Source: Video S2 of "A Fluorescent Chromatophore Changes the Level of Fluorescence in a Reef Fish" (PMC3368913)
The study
The authors examine red-fluorescent, dendritic cells in the fins of the pygmy coral reef goby Eviota pellucida. They test whether nerve stimulation, a neurotransmitter or hormones affect these cells, using cut fins in a flow chamber of saline.

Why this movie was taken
It is a timelapse of the cells' fluorescent particles (fluorosomes). Red is the cells' own natural fluorescence, with no added dye or label; excitation is turquoise, and emission is collected at about 590-660 nm. Non-fluorescent tissue stays dark. The view is a single panel from a widefield fluorescence microscope. The methods give one still every 5 s after the saline was replaced; playback is about 35 times real speed. No clock is printed. White bar, top left: 100 µm. Unsure: the listed caption mentions a single cell and no treatment, but several cells are visible, which fits the companion movie of tissue given high-potassium saline (used to stimulate neurons). The treatment is therefore probably, not certainly, high potassium.

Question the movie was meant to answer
Does the distribution of fluorescent material within the cells change over time, and if so how?

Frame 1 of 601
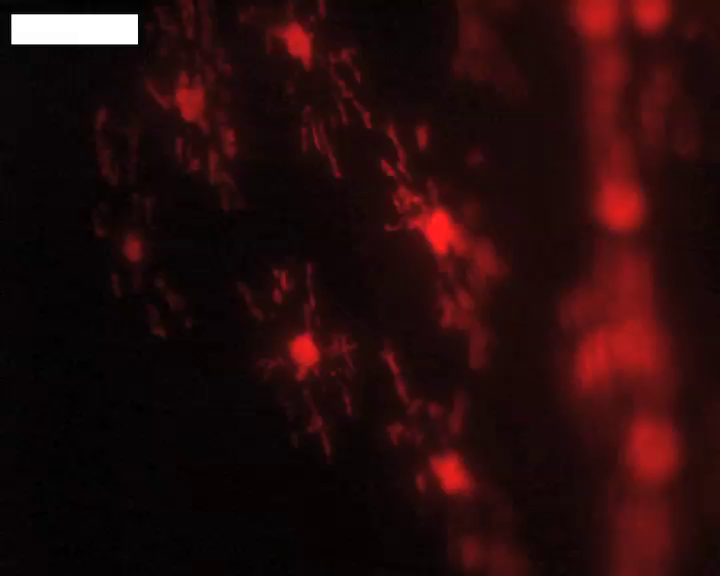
These are fluorescent chromatophores, branched pigment cells in the goby's fin skin, and their natural fluorescence marks where the fluorosomes sit rather than the cell outline. Most in-focus cells have a compact bright centre about 20-25 µm across, and the cell farthest from the ray a smaller one, surrounded by thin, broken streaks reaching roughly 60-100 µm away. The centre is packed with fluorosomes, while the streaks are probably fluorosomes strung along dendrites, with gaps where particles are sparse. The blurred row of cells alongside lies out of the focal plane, probably along a fin ray, so its particle distribution cannot be read reliably.

In other fish chromatophores, motors carry pigment organelles along microtubules, kinesin outward and dynein inward. In sand goby chromatophores noradrenaline gathers pigment, and raising cAMP disperses it in melanophores (PMC4365489). If this fin is in high-potassium saline, which is not certain, surviving nerve endings should depolarize and release transmitter even though the fin is cut. The test is whether fluorosomes then move, and which way.

The cells are partly dispersed, yet in the companion film of potassium-stimulated fin many cells start as filled stars with their arms packed. Here compact centres already stand apart from broken streaks, so these cells have probably begun to gather their cargo, although one frame cannot show transport. They could still shift either way.

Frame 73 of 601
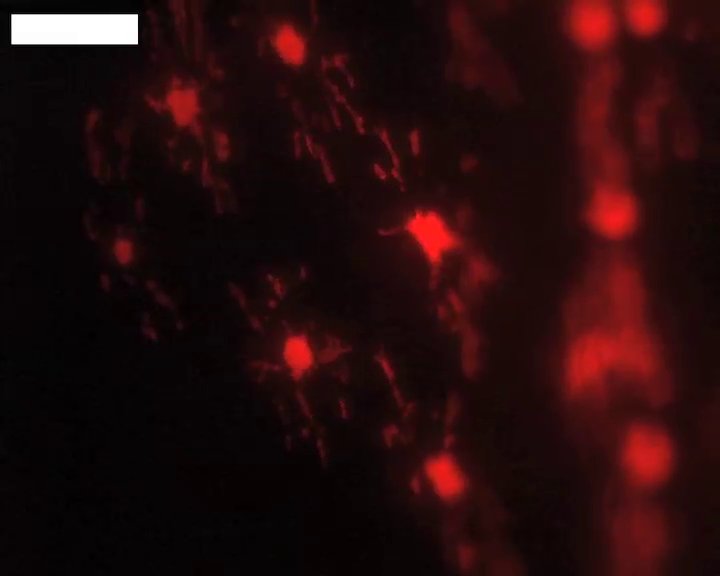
The cells have begun to aggregate: fluorosomes are moving inward along the dendrites and piling up at the cell centre. The clearest case is the brightest in-focus cell. Its tangle of short branches on the side toward the fainter cells merges into the centre, which becomes larger and brighter, leaving one curved, filled process. The uppermost cell's centre also becomes smoother and rounder, while streaks around several others thin and break up. Distal streaks remain sharp, so defocus or bleaching alone cannot explain the selective clearing near the centre. The tissue also drifts slightly, but that would not merge branches with a centre.

Clearing is gradual and uneven. Fluorosomes near the centre join it first, while distal ones lag, opening dark gaps. The dendrites probably stay extended as their cargo leaves. Dynein-driven transport after noradrenaline release and a fall in cAMP would fit, but the movie shows neither the motor nor the signal.

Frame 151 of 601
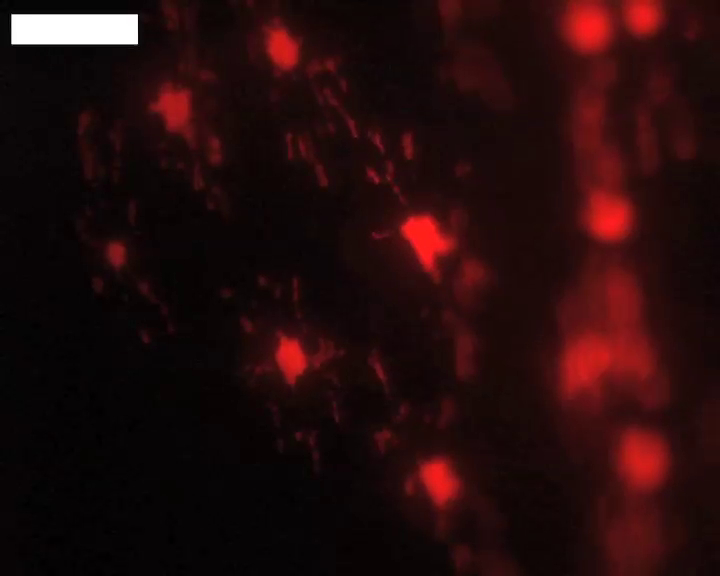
The fluorosomes keep aggregating, now in stepwise batches drawn from farther along the dendrites. In the round cell below the brightest one, a separate streak on the side facing away from that bright cell first joins the centre as a tapered tail, and the tail then shortens into it. On the opposite side, a fluorosome cluster that had stayed put draws out late into a thin line about 30 µm long, pointing into the dark gap toward the centre. Such delayed starts suggest that fluorosomes respond branch by branch, probably because motor engagement or track access differs locally.

The brightest cell draws most of the clusters on its ray side into a long strand that joins the centre and shrinks to a short tail. On its other side the nearest dash begins to send a thin tip into the cleared gap, while the curved process still holds fluorosomes. The lowest cell loses the strand linking it to particles farther out. Distal clusters persist around most cells, so aggregation remains incomplete. Slight defocus may contribute to the general dimming, but not to these inward-directed rearrangements. That several cells shift the same way fits a shared signal, such as transmitter release, without identifying it.

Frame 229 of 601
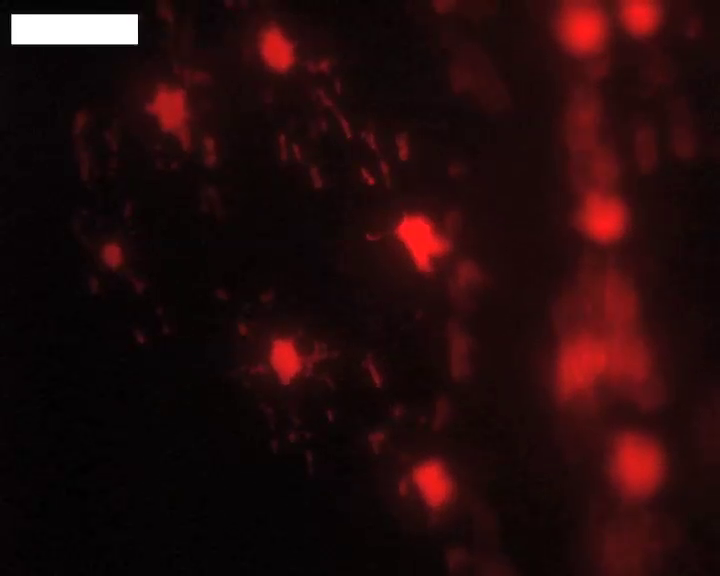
Aggregation continues as separate runs along individual dendrites, with quiet gaps between them. The brightest cell empties the thin strand that led from its centre toward the distal clusters, then receives another small batch along the same route, and its tail on the opposite side shortens into the centre. In the round cell below, the thin line that formed late runs inward at about 8 µm per still, roughly 1.6 µm/s if stills are 5 s apart, and disappears at the centre. The lowest cell also loses a short tail, leaving a more compact centre.

The uppermost cell draws in a compact batch from about 75 µm away. It slips off the cluster of dashes between this cell and the brightest one, crosses the dark gap and reaches the centre. Most of the dashes stay behind, so they act as reservoirs that release a little cargo at a time, and some lie on usable tracks. Others may be weakly coupled to motors or belong to interleaving dendrites. The brightest cell's curved process also keeps its cargo. Because these remnants stay sharp, the emptied stretches beside them are not simply bleached or defocused. No cell visibly redisperses, so the inward bias persists.

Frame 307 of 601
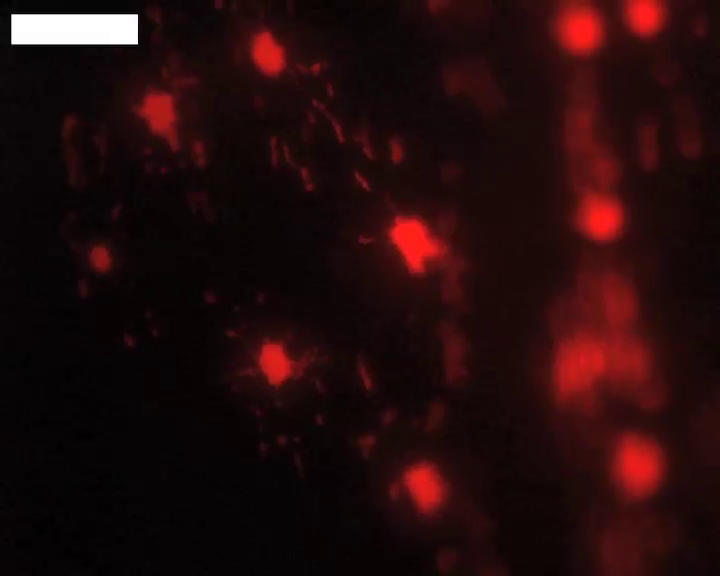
Aggregation goes on as small late batches, each still running inward at about the pace of earlier ones. The brightest cell shows it best: fluorosomes from the dashes toward the uppermost cell cross the gap early in the interval, a thin line forms along the same route midway and fades as its cargo reaches the centre, and a third batch is part-way across at the end. These runs cover the gap at about 7-10 µm per still, so what is late is their start, not their speed. Motors may engage late at the dashes, or cargo may need time to come free; most neighbouring dashes stay put.

The round cell also moves a batch from about 60 µm out on the side away from the brightest cell, but it halts about 33 µm from the centre, showing that a run can stop before it docks. The brightest cell's tail shortens slightly, and the small cell farthest from the fin ray loses a short streak beside its centre. That centre gains little, so bleaching or defocus may contribute. The round cell's side branches thin only modestly. The fin membrane also shifts about 8 µm relative to the ray, so I judge transport relative to each cell's own centre. No clear redispersal appears, so the inward bias persists.

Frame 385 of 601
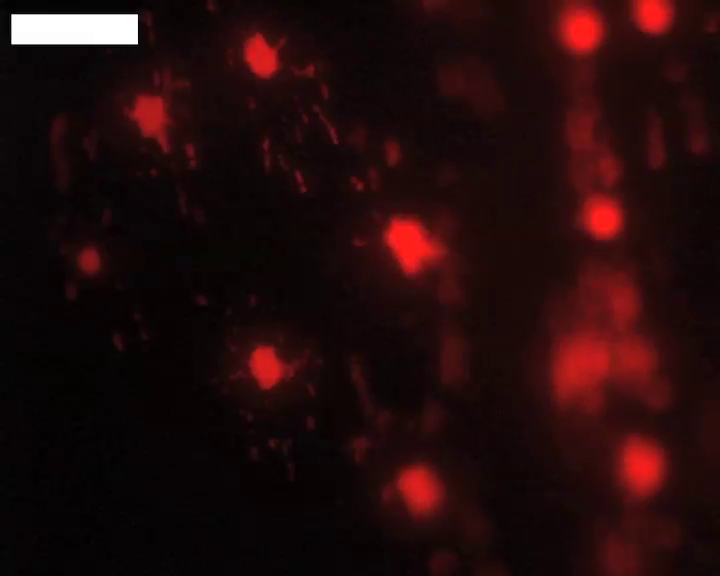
Inward transport continues in several cells, although most of the remaining fluorosomes hold their places. The brightest cell takes in the batch that was crossing its gap. Behind it, a dash on the uppermost-cell side slides about 20 µm toward the brightest centre, more slowly than the earlier runs at about 3 µm per still. The sharp dash nearest the centre sheds a faint line inward as it shortens to a spot. These moves show that some long-parked fluorosomes are late rather than permanently stuck.

The uppermost cell receives cargo from two sides. A thin string runs in from beyond its far side and docks, leaving a short spike on the centre, while another batch leaves the dashes on the side facing the brightest cell. The spike is therefore newly arrived cargo, not renewed outward growth. Part of the abrupt sharpening late in the interval comes from a video compression refresh.

The round cell keeps its short side branches, and most dashes between the uppermost and brightest cells persist, so some cargo is still poorly coupled to motors or tracks. The cells spread apart across the fin, with those farthest from the ray shifting most, about 9 µm, probably as the cut membrane tilts or is pulled. No clear redispersal is visible.

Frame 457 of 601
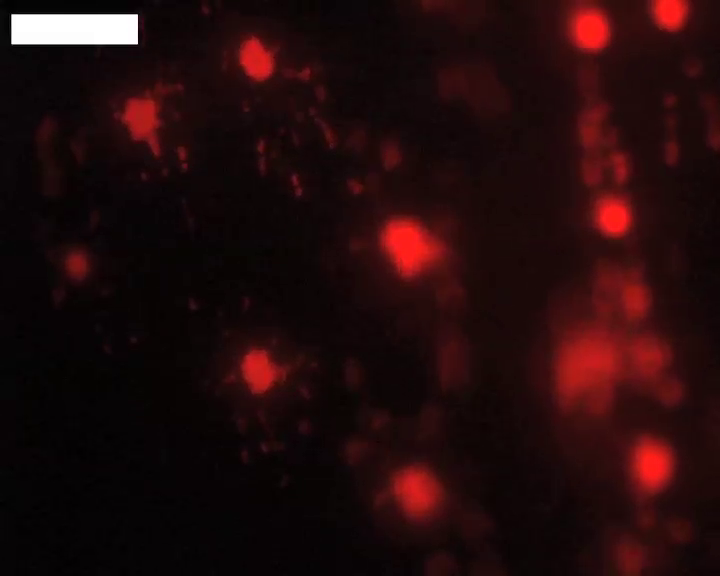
The cells go on aggregating, with delayed batches still setting off in at least four of them. In the round cell, a distal cluster about 65-80 µm out gains material from farther along its dendrite, then sends a thin line across the gap toward the centre. The lowest cell takes in a faint batch shed by the clusters toward the round cell. The small cell farthest from the ray draws in one from its round-cell side. The strand beyond the tail of the uppermost cell's neighbour shortens and slides about 30 µm inward rather than merely fading.

The runs proceed at about 4-10 µm per still, roughly 0.7-2 µm/s if stills are 5 s apart, much as before. So the inward signal and the motors still work, and the long wait lies in releasing cargo or starting a run. The round cell's short side branches and most dashes between the uppermost and brightest cells stay put and may be truly stranded. The small cell's peak dims while its total central signal holds, which points to defocus.

The fin itself also moves: ray cells and the farthest membrane cell separate by about 18 µm, while blurred material along the ray resolves into rounded spots. The cut fin is probably flattening or tilting. Those ray cells now show compact centres, but sharper focus cannot tell us when they aggregated.

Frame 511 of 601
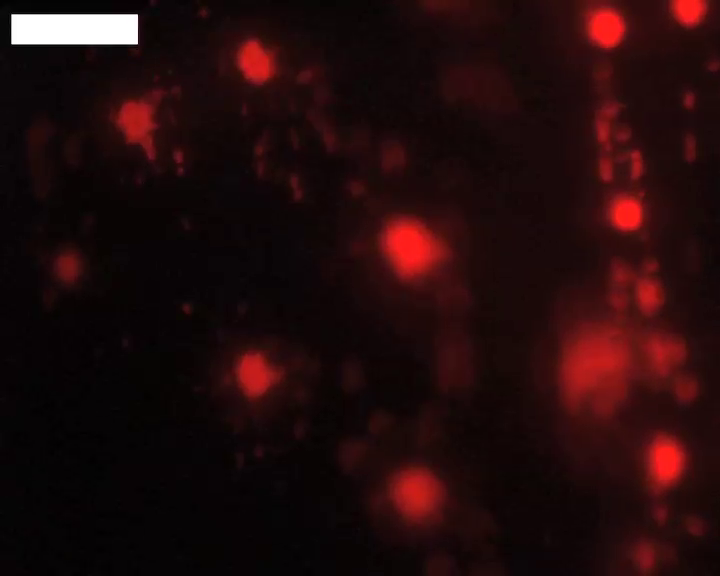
Inward batches still arrive as focus worsens. The round cell's thin line contracts into its centre early in the interval. The neighbour's advancing strand comes to rest beside its short tail, followed by a small spot along the same path, and the small cell farthest from the ray draws in another faint spot. Near the end, the dashes on the brightest-cell side of the uppermost cell begin to stretch toward its centre. Aggregation is thus sparse but unfinished, and only cargo that stays put through these runs is a candidate for being stranded.

The round cell's fine side branches drop to a stub in one abrupt step without its centre growing brighter. A video compression refresh on top of defocus explains this better than transport.

The fin continues to tilt or flatten. Ray cells and the farthest membrane cell separate by roughly another 18 µm, and the ray comes into focus as the membrane leaves it. Between the ray cells' compact centres, smooth patches resolve into small, separate fluorosome clusters, some in paired rows along the ray. These cells probably also retain cargo in dendrites aligned with the ray, though some clusters could belong to other cells. Their gradual sharpening does not show that material moved outward.

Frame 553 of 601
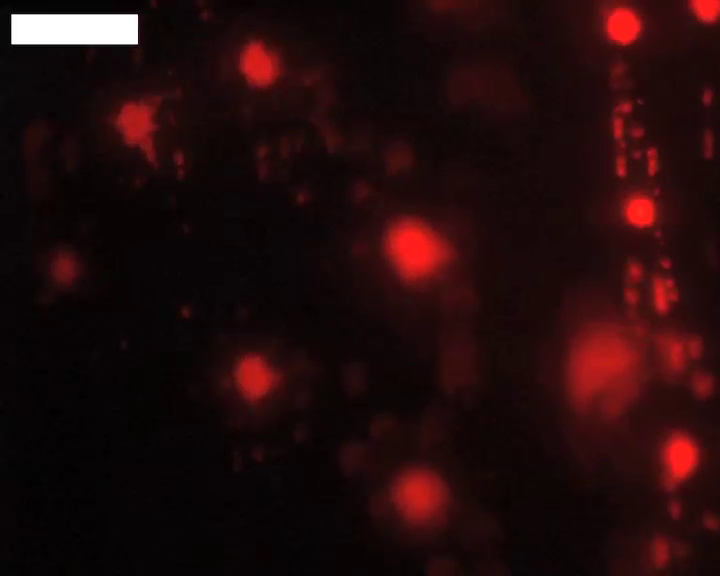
The uppermost cell launches another inward batch, so aggregation has not ended. Part of a distal cluster about 95-100 µm from its centre draws out, detaches and moves to about 70 µm by the end of the interval, leaving a smaller remnant behind. A nearer strand on the same side also shortens inward. The neighbouring clusters hold their distances from the same centre, so fin drift does not explain the run. Fluorosomes that had waited since the start can still be picked up, probably when motors engage or a tether lets go.

The neighbour keeps its short tail. The spot nearest the brightest cell fades in place as the membrane there blurs, which does not establish transport.

The ray and the farthest membrane cell separate by another 14 µm or so as the cut fin keeps tilting or flattening. Better focus resolves the ray cells' clusters into fine dots, and a thin dotted chain now links one compact centre to the paired rows beside it. Those rows therefore probably include that cell's own dendrites, still carrying fluorosomes along the ray. The chain sharpens gradually in place, which argues against outward transport. The large blurred cell beside the ray shifts only about half as far as the ray cells and stays blurred, so it probably lies in another skin layer; its fluorosome distribution remains unreadable.

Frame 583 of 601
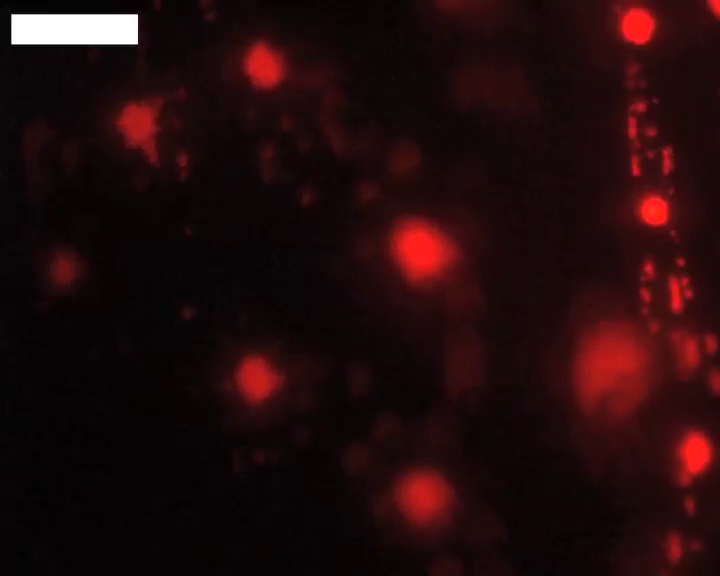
The uppermost cell's late batch keeps moving inward, from about 70 µm to about 50 µm from its centre, at about 5 µm per still. It passes a neighbouring cluster that keeps its distance, so this is transport along a dendrite and not blur or fin drift. The speed is only somewhat below that of early runs, which fits motors that still pull well once engaged.

Elsewhere I see no clear transport. Along the ray, the clusters around the best-focused cell keep their positions relative to its centre to within about 1-2 µm, although the ray has shifted about 11-12 µm. Fluorosomes that hold station like this are probably stranded or tethered in the dendrites, or waiting between runs, though a balance of opposing motors could look the same. In the membrane, the spot nearest the brightest cell keeps its distance from that centre while blurring, and the uppermost cell's neighbour keeps its tail.

The fin displacement is graded: almost none at the farthest membrane cell, about 5 µm at the brightest cell, and most at the ray. The membrane is therefore probably unfolding or tilting. The movement has not slowed across recent intervals, so continued pull or flow is likelier than simple relaxation.

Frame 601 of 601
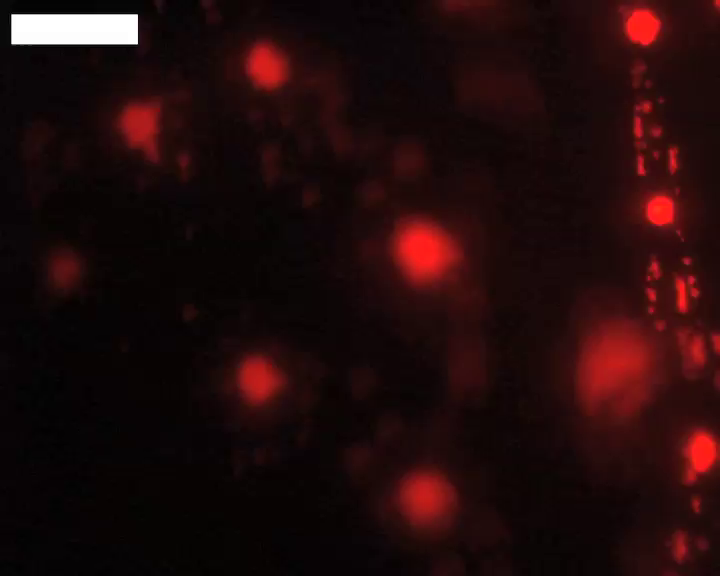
The cells end the movie aggregated, with one late batch still on its way. In the uppermost cell it has come to about 40 µm from the centre, blurred but clearly nearer than before, and has not docked. Along the ray, fluorosome clusters keep their distances from the best-focused cell's centre to within about 1 µm while the whole ray shifts about 5 µm. The fin is therefore carrying them, and they are probably tethered, stranded or waiting in the dendrites. The uppermost cell's neighbour keeps its tail, although its edges soften with the surrounding membrane. The farthest membrane cell barely moves, so the graded tilt or unfolding continues without obvious slowing.

Overall, fluorosomes in the in-focus membrane cells moved inward branch by branch. Most of the gain at the centres came early, but separate batches kept starting to the end, while some cargo never left. The shared direction fits nerve-released noradrenaline lowering cAMP and favouring dynein. However, the treatment is uncertain, and without an untreated control or receptor block this movie cannot establish that pathway. The absence of visible redispersal, together with continuing inward runs, suggests that the aggregating signal lasted, although loss of outward transport in the cut fin remains possible.

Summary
Fluorosomes are fluorescent organelles inside branched skin cells. Moving them between dendrites and cell centre changes how far the cell's fluorescence spreads. In other fish chromatophores, dynein carries such cargo inward along microtubules and kinesin carries it outward; in sand goby, noradrenaline gathers pigment and raised cAMP disperses it in melanophores (PMC4365489).

At frame 1 the membrane cells were only partly dispersed, less so than the filled stars that start the companion potassium film. By frame 73 fluorosomes were gathering centrally, and inner dendrites cleared branch by branch through about frame 229, when most of the rise in central signal was over. Transport did not stop there. Single batches kept leaving distal clusters: into the brightest cell up to about frame 323, into the uppermost cell near frame 347, into the round cell near frame 470, and toward the uppermost cell from about frame 521 to the end. Some cargo stayed in the periphery throughout. From about frame 229, and faster after 385, the cut fin tilted or unfolded, blurring the membrane cells and bringing the ray cells into focus.

Exact times are uncertain. Each still is held for about six frames, so 5 s per still gives about 8 min in all, with the main clearing in about 3 min; 35-fold playback at an assumed 25-30 frames per second gives 12-14 min.

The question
Yes: fluorosomes shifted from dendrites toward the cell centres, incompletely and without visible return. The movie answers this clearly for the in-focus membrane cells. Frames 1 to 229 show the bulk of it: dendritic streaks thin, the brightest cell's branches merge into an enlarged centre, and remaining fragments stay sharp, which argues against defocus or bleaching alone. Frames 425 to 475 (round cell) and 521 to 601 (uppermost cell) show that inward runs continue after the main phase.

The later phase is answered only partly, because focus loss after about frame 480 could hide small movements; the ray cells' early behaviour is unreadable, though their clusters hold still once in focus. The cause is not answered: the treatment is uncertain, the companion tissue film already fits the potassium caption, and this movie has no untreated control, washout or receptor block.

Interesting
1. Runs start at very different times but travel at similar speeds, mostly about 4-10 µm per still (roughly 0.7-2 µm/s at 5 s per still), even late. The start of a run, not motor speed, seems to set the timing. I am confident of the asynchrony, less so of its cause. Single-fluorosome tracking with labelled microtubules, plus uniform noradrenaline, could separate local motor engagement from uneven transmitter delivery.

2. Some distal fluorosomes stayed behind after their neighbours left, yet others that looked just as stuck moved in late. Remnants may be tethered, detached from motors, on broken tracks or simply waiting; some may belong to interleaved cells. Membrane labelling would assign them to cells; longer recording in stable focus, then repeated stimulation and washout, would show which particles never move.

3. Ray cells keep dotted clusters in paired rows along the ray (frames 553 and 601). Their dendrites may follow ray structure, perhaps bone, nerves or vessels. The alignment is clear; the partner tissue is a guess. Confocal imaging with bone, nerve and vessel labels would test it.

